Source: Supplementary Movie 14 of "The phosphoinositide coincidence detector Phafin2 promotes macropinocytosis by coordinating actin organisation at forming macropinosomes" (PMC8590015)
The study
Macropinocytosis is actin-dependent uptake of extracellular fluid, in which membrane ruffles form cups that close into large vesicles (macropinosomes). The authors film human cells to ask where and when Phafin2, a protein with lipid-binding PH and FYVE domains already known from endosomes, appears during this process, and how that relates to actin.

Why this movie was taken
To view Phafin2 together with actin-driven ruffles in three dimensions. One hTERT-RPE1 cell (retinal pigment epithelium) expresses Phafin2-GFP and Lifeact-SNAP, a marker of actin filaments. The caption gives no display colours; judging by the pattern, green is probably Lifeact and red Phafin2-GFP. The paper's general protocol stimulates RPE1 cells with HGF (50 ng/ml) to increase macropinocytosis. Single panel, rendered from oblique plane light-sheet volumes. Volumes are stated to be 10 s apart; the printed clock runs only from 0 to 59 s over 60 frames, so it probably counts frames rather than real seconds. Scale bar 5 µm.

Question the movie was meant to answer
Where and when does each of the two signals appear in the cell, and how do they relate to each other over time?

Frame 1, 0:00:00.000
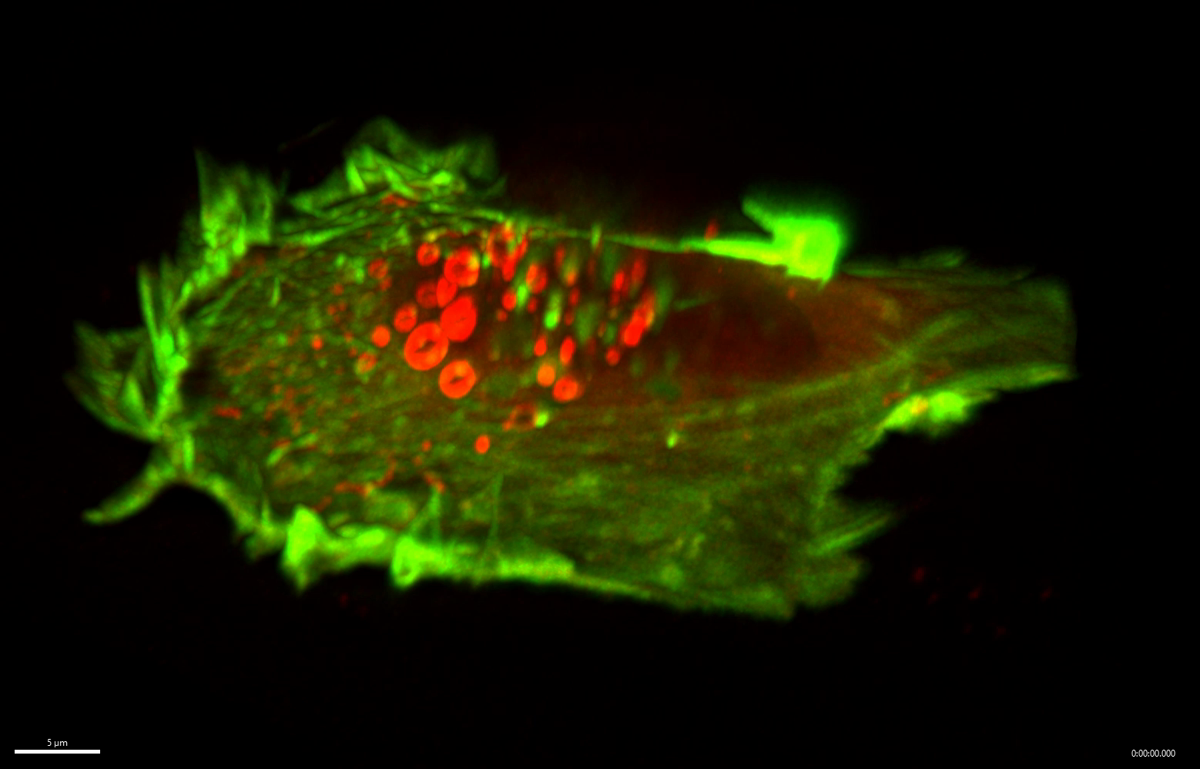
This RPE1 cell is already ruffling and holds a stock of internalized, Phafin2-coated vesicles. Lifeact, assigned here by its pattern, concentrates in folded sheets along the broad end and parts of both flanks, while thinner filament bundles run through the body toward the narrower end. In other cells, growth factors such as HGF activate Rac and PI3-kinase, Arp2/3-driven branched actin pushes up ruffles, and some of these curl into cups that seal around fluid. The new macropinosome then sheds its actin, moves inward and matures, gaining PI3P, the lipid that FYVE domains bind.

Phafin2 fits that late stage now: it outlines round vesicles up to about 2.5 µm across, clustered between the ruffling end and a dim zone that is probably the nucleus. Their size suggests macropinosomes, though enlarged endosomes could look similar. Most carry little Lifeact, but a few have an actin patch against one side. The ruffles themselves are largely free of Phafin2. Small puncta and short, irregular Phafin2 structures lie nearer the margin, and could be young macropinosomes or ordinary endosomes.

One frame cannot give the order of events. The experiment asks whether Phafin2 arrives during cup formation, at closure, or only after actin has gone.

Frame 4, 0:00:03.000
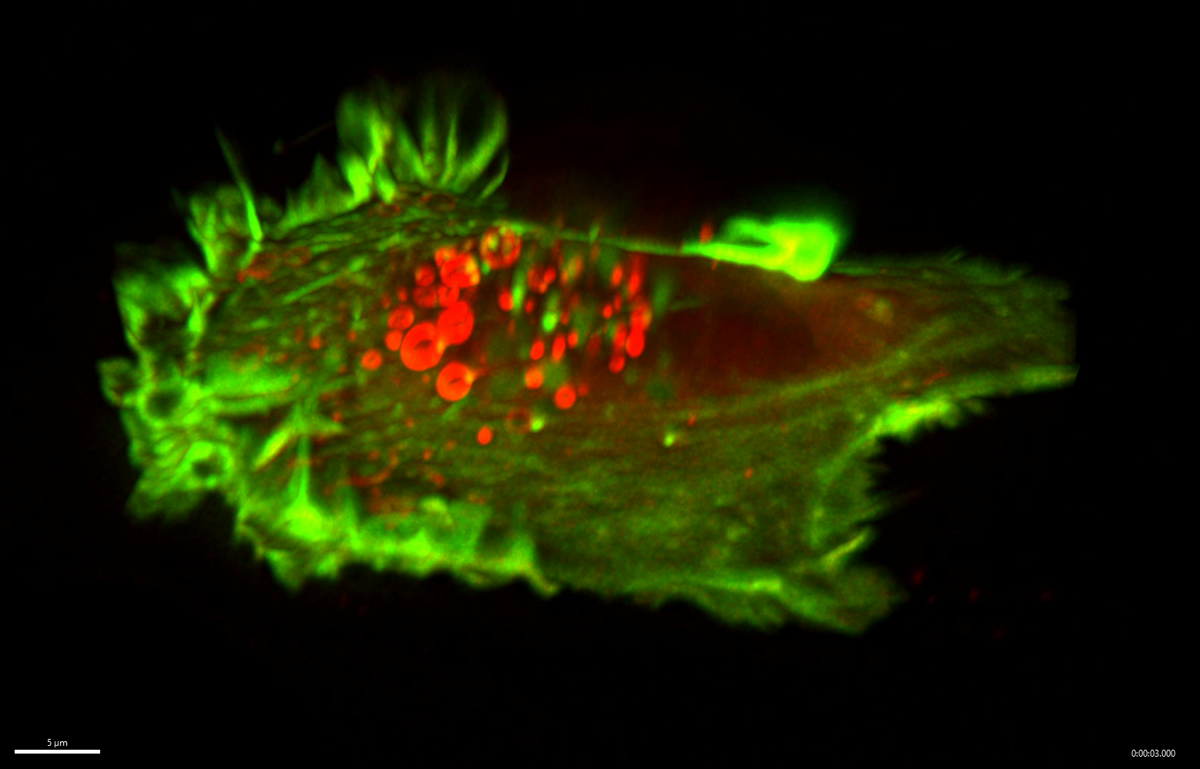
The actin machinery at the broad end is rebuilding its ruffles into cup-like folds within three volumes, about 30 s at the stated interval. The long side projection spreads into a sheet, and the margin then curls until Lifeact-rich walls surround two dark hollows roughly 1-2 µm wide. These are good candidates for macropinocytic cups, though whether they are open or sealed is unclear. A flank ruffle meanwhile fans outward, stiffened by rib-like filament bundles. Such speed fits rapid actin assembly and disassembly, probably Arp2/3-driven.

Phafin2 does not visibly line either hollow, so it is not enriched on these actin-walled folds so far; recruitment at or after closure remains possible. Faint Phafin2 patches now lie just behind a flank ruffle, but no cup can be traced to them.

The large coated vesicles barely move and keep their Phafin2. Small Lifeact-positive spots beside several of them last across volumes, perhaps local actin patches, or overlap in the projection.

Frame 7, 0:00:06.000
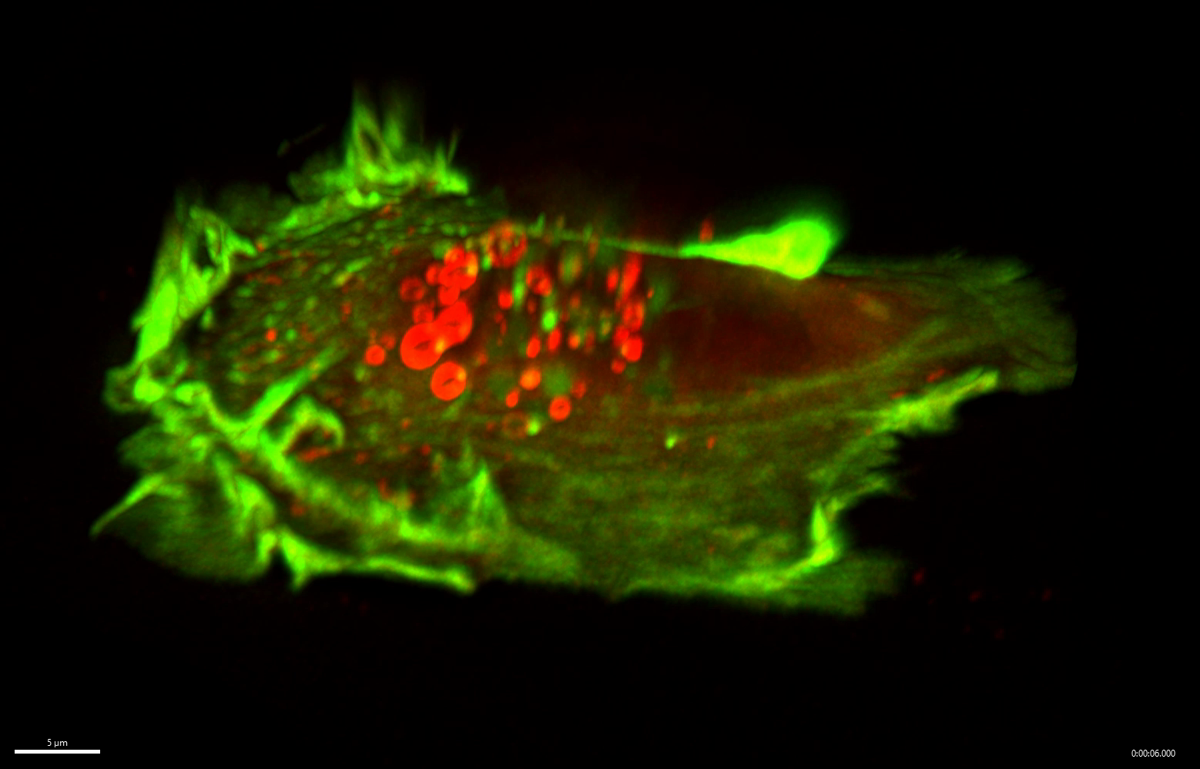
The actin network at the broad end is turning over completely. Within about 30 s the cell spreads a thin new lamella at one corner, while Lifeact-rich ruffles behind it gather into a ridge lying over the cell body. The flank fan folds down to a narrow remnant. The two earlier hollows flatten and are lost without a traceable Phafin2 vesicle, so they may have been folds or cups that failed to seal.

A better candidate forms behind the margin, where a ruffle arches around a dark hollow about 2 µm wide. Phafin2 lies along one side of it while Lifeact still borders the rest. That could be early recruitment to a closing or just-closed cup, but Phafin2 structures were already nearby, so overlap is possible. Faint, irregular Phafin2 rings nearer the edge also come and go, unlike the steady coats deeper in.

Those large vesicles keep their Phafin2. The biggest two, which already abutted at the start, stay pressed together, though nothing shows fusion.

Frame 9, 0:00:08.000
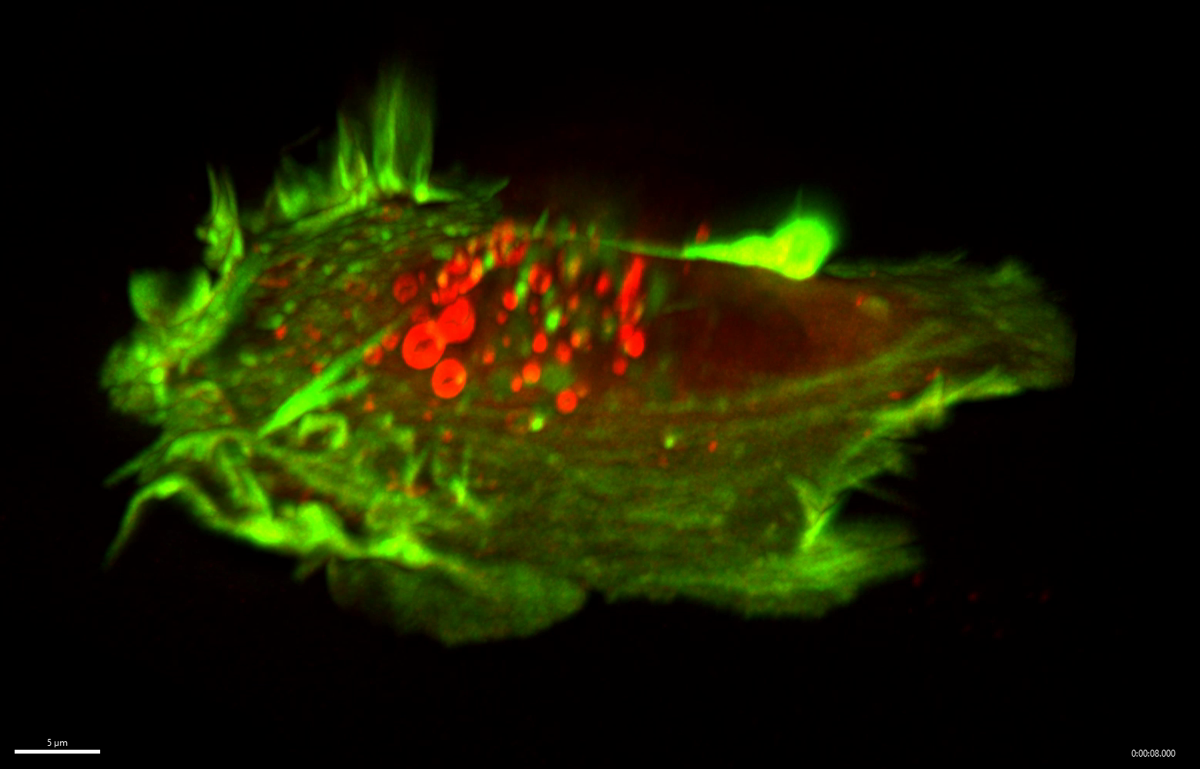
The actin machinery takes down the inner ridge while building new sheets around it. Within about 20 s at the stated interval, the ridge's Lifeact band thins and breaks into small spikes and curled loops. A thin, Lifeact-dim lamella spreads about 3 µm beyond the margin, mostly in one volume. Such a jump probably combines rapid assembly with a ruffle unfolding. The opposite flank raises taller sheets, so ruffling shifts place rather than stopping.

The candidate cup tightens: its Lifeact arch curls into an almost complete loop, and the hollow shrinks to roughly 1 µm. Its Phafin2 persists for one volume, then fades while the actin remains. That argues against steady coat build-up here, but fits either brief recruitment around closure or a neighbouring structure moving away. Closure itself is not resolved. Irregular Phafin2 patches also lie among the new loops.

The largest vesicles stay strongly coated, and the touching pair remains distinct, so contact has not led to visible fusion.

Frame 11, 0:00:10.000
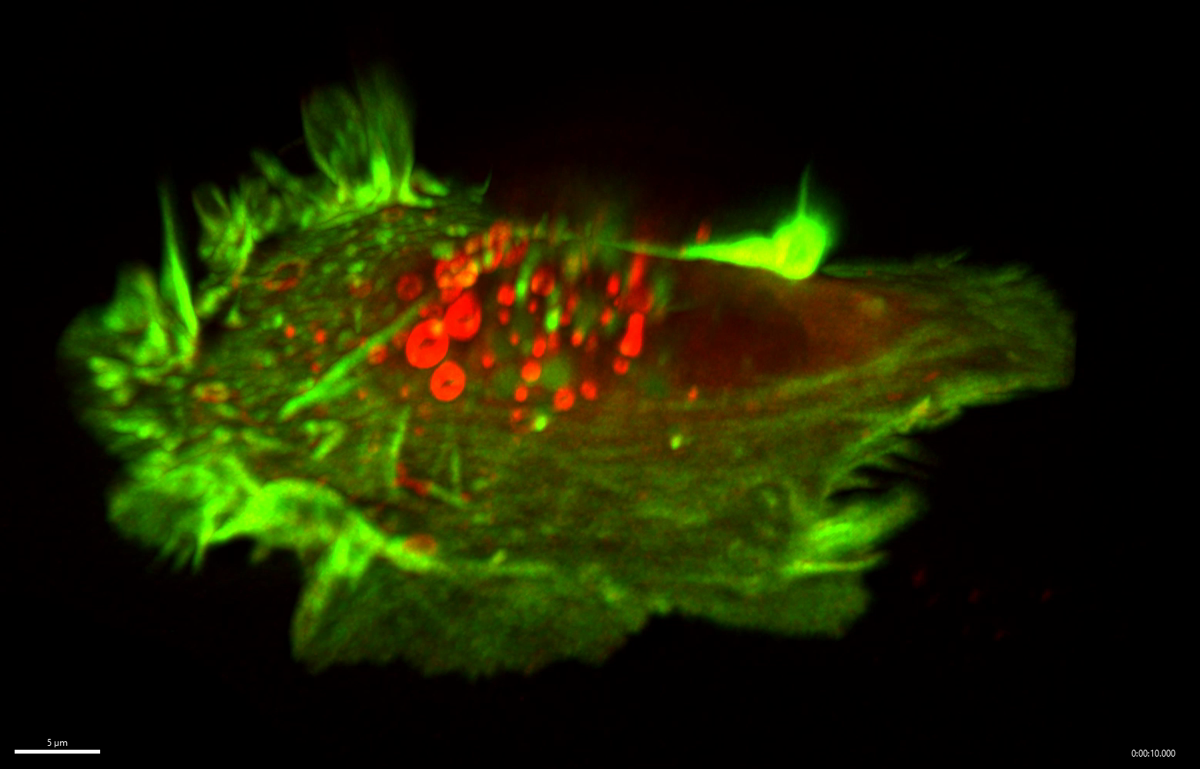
The cell now advances its front while Phafin2 gathers on irregular compartments just behind the ruffles. In about 20 s at the stated interval, the broad end moves out roughly 2 µm, and the lower-flank lamella widens along the edge, so its spread was not a one-volume unfolding. Sustained branched-actin assembly probably drives both.

The candidate cup opens into a wedge of Lifeact and leaves no Phafin2 vesicle, weakening the idea that it sealed.

Better candidates lie elsewhere. Beside the lower ridge, a Lifeact-bordered body with faint Phafin2 becomes a Phafin2-rich vesicle about 1.7 µm wide, still touching actin. Near the broad end, two faint, crumpled Phafin2 outlines sharpen, one becoming more compact, and Phafin2 also strengthens at the foot of actin spikes. This fits recruitment to newly closed macropinosomes while actin remains nearby, although closure was not seen and older endosomes could have moved in.

The large, smooth vesicles keep their coats; the touching pair stays separate.

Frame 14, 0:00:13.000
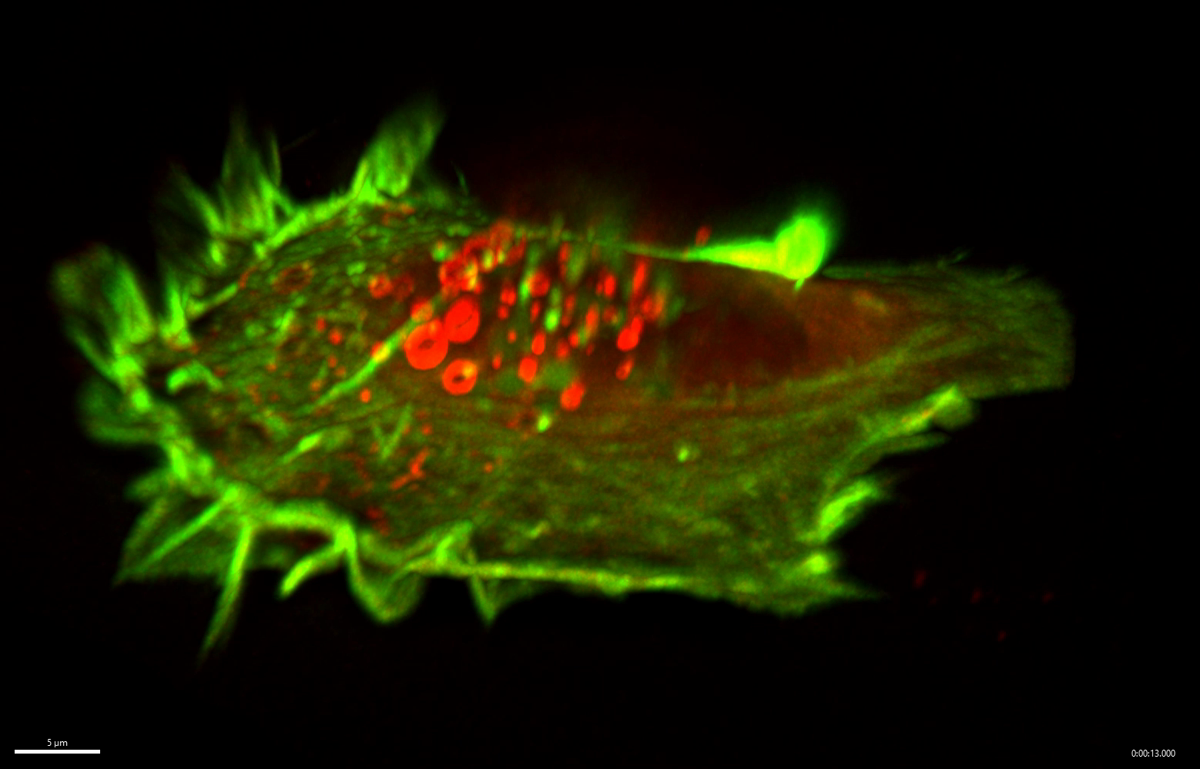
The cell folds its lower-flank lamella back onto the body in about 30 s at the stated interval. The thin sheet shortens from nearly 5 µm to a bright Lifeact-rich rim, collapsing first nearer the broad end and then along the rest. Probably branched actin disassembles while the membrane folds back; such backfolding can trap fluid, but the rim shows no Phafin2-lined pocket yet. At the broad end, the crowded ruffles resolve into a narrower ridge with long ribs.

The Phafin2 vesicle beside the lower ridge loses its outline within one volume, as does a small ring near the front, so neither proves lasting recruitment. A branched Phafin2 structure behind the ridge persists and changes shape; it could be a tubulating endosome or a macropinosome squeezed by actin.

Clearer is a vesicle near the coated cluster, which moves about 1 µm inward as its Phafin2 ring strengthens, consistent with maturation away from the ruffles. The large vesicles keep their coats, and the touching pair remains distinct.

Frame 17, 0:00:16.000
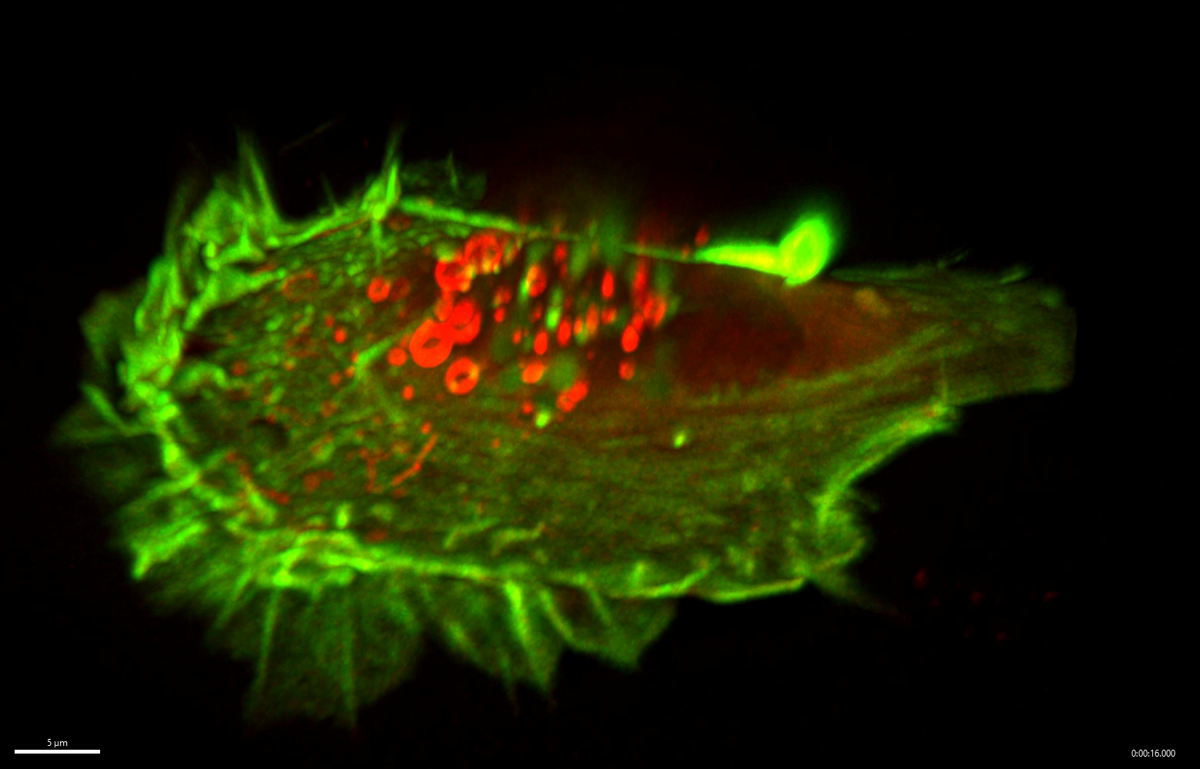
The cell re-extends the flank it has just folded back: spikes appear along the rim first, then sheets up to about 8 µm long, stiffened by Lifeact-rich ribs, all in about 30 s at the stated interval. At the broad end, a thin sheet spreads briefly before the ruffles condense into a thick ridge. Branched actin is probably cycling between spreading and backfolding, and the new sheets carry no evident Phafin2.

Behind that ridge, a dark hollow widens and rounds to about 2 µm with neither a Lifeact-rich wall nor a clear Phafin2 ring. It could be a fluid-filled compartment awaiting Phafin2, or simply a surface pit.

Deeper in, a straight Lifeact bundle shortens and the small Phafin2 vesicle overlapping it separates, moving about 1 µm inward. This fits actin loss after uptake, but the bundle may only have lain above it. The branched Phafin2 structure draws out into a strand roughly 3 µm long, away from dense actin, which favours a tubulating endosome over squeezing.

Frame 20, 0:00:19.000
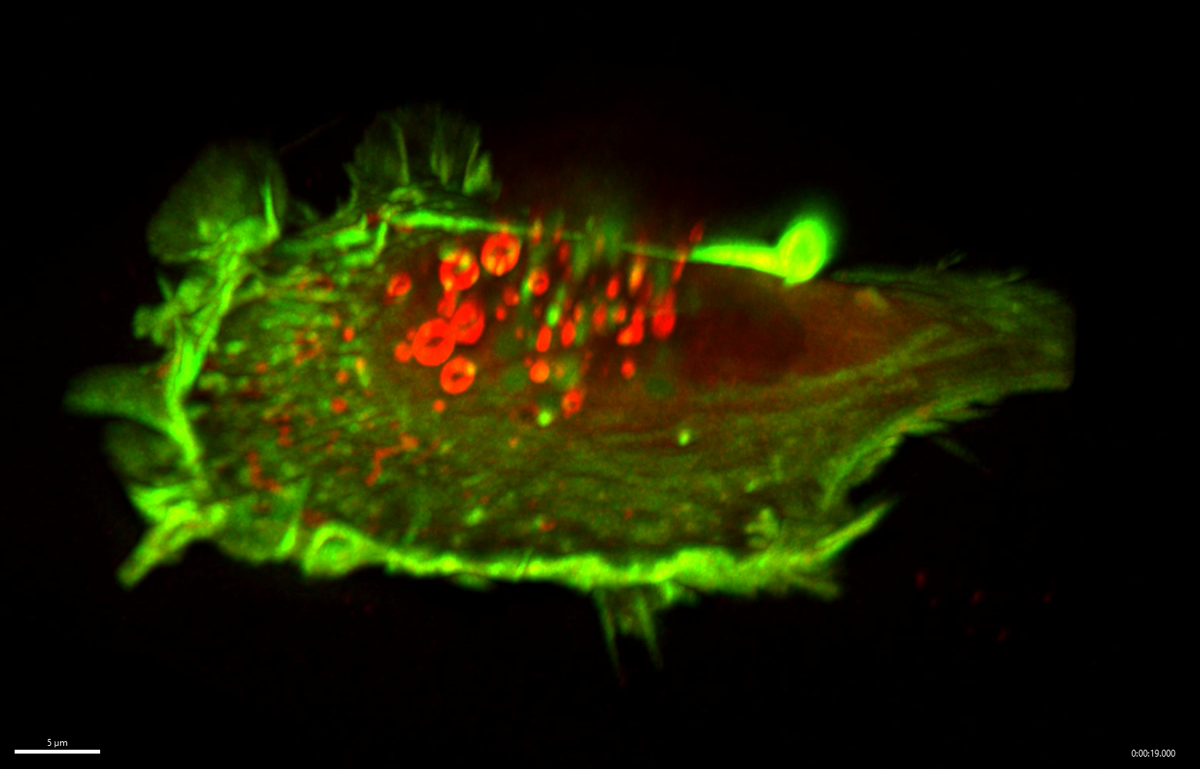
The cell folds its long lower-flank sheets back onto the body in about 30 s at the stated interval. They collapse away from the broad end first; the last sheet, nearer that end, falls within one volume, leaving a thick Lifeact-rich rim. There the rim curls into a loop about 3 µm across, a good cup candidate, with no Phafin2 lining its narrow hollow. The opposite flank meanwhile raises rounded sheets, so protrusion again shifts place.

The dark hollow behind the ridge gives the more telling sequence. Phafin2 first edges one side, then an irregular Phafin2 patch about 1 µm wide occupies its place while the hollow disappears. This favours an internal compartment that gains Phafin2 after its actin coat has gone, then shrinks or crumples; a pit flattening over an endosome could look similar.

The straight Phafin2 strand vanishes within one volume, while its branched neighbour persists and bends, consistent with a dynamic tubular endosome. The large vesicles keep their coats.

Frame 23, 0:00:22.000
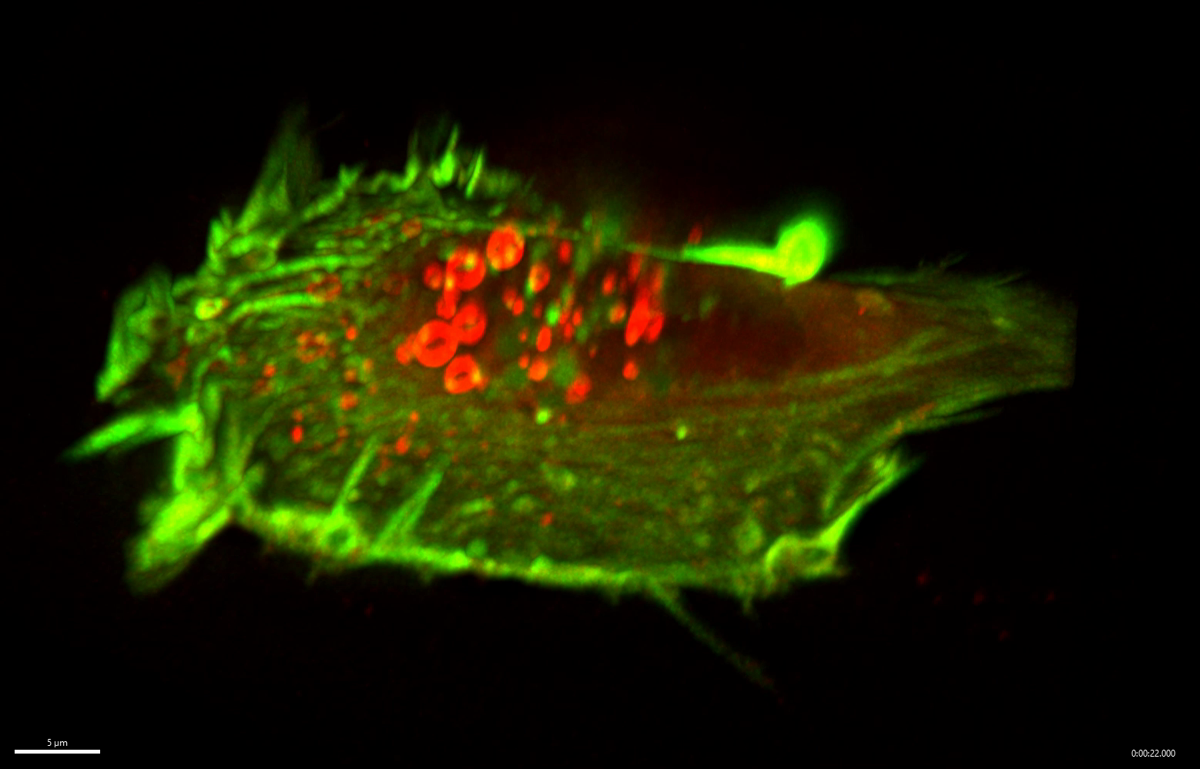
The cell is dismantling the rounded sheets at its broad end: within about 30 s at the stated interval they narrow and fold into thick Lifeact-rich blades, while the front ridge breaks up.

Inside that collapsing actin a new cup candidate appears. A Lifeact ring roughly 1 µm wide, first with a dark centre, brightens and then overlaps Phafin2 signal. This could be early Phafin2 recruitment around closure, with actin still present, though a Phafin2 structure at another depth could overlap in the projection. The loop on the lower rim tightens to under 2 µm without clear Phafin2, so actin curling alone does not bring it in.

Just behind the ruffles, several faint Phafin2 outlines persist and sharpen, including a crumpled, beaded ring; gradual recruitment to young macropinosomes is likely. The branched strand shortens into separate spots, fitting breakup or retraction of a tubular endosome. A smaller coated vesicle moves about 2 µm inward to join the large ones, with no visible fusion.

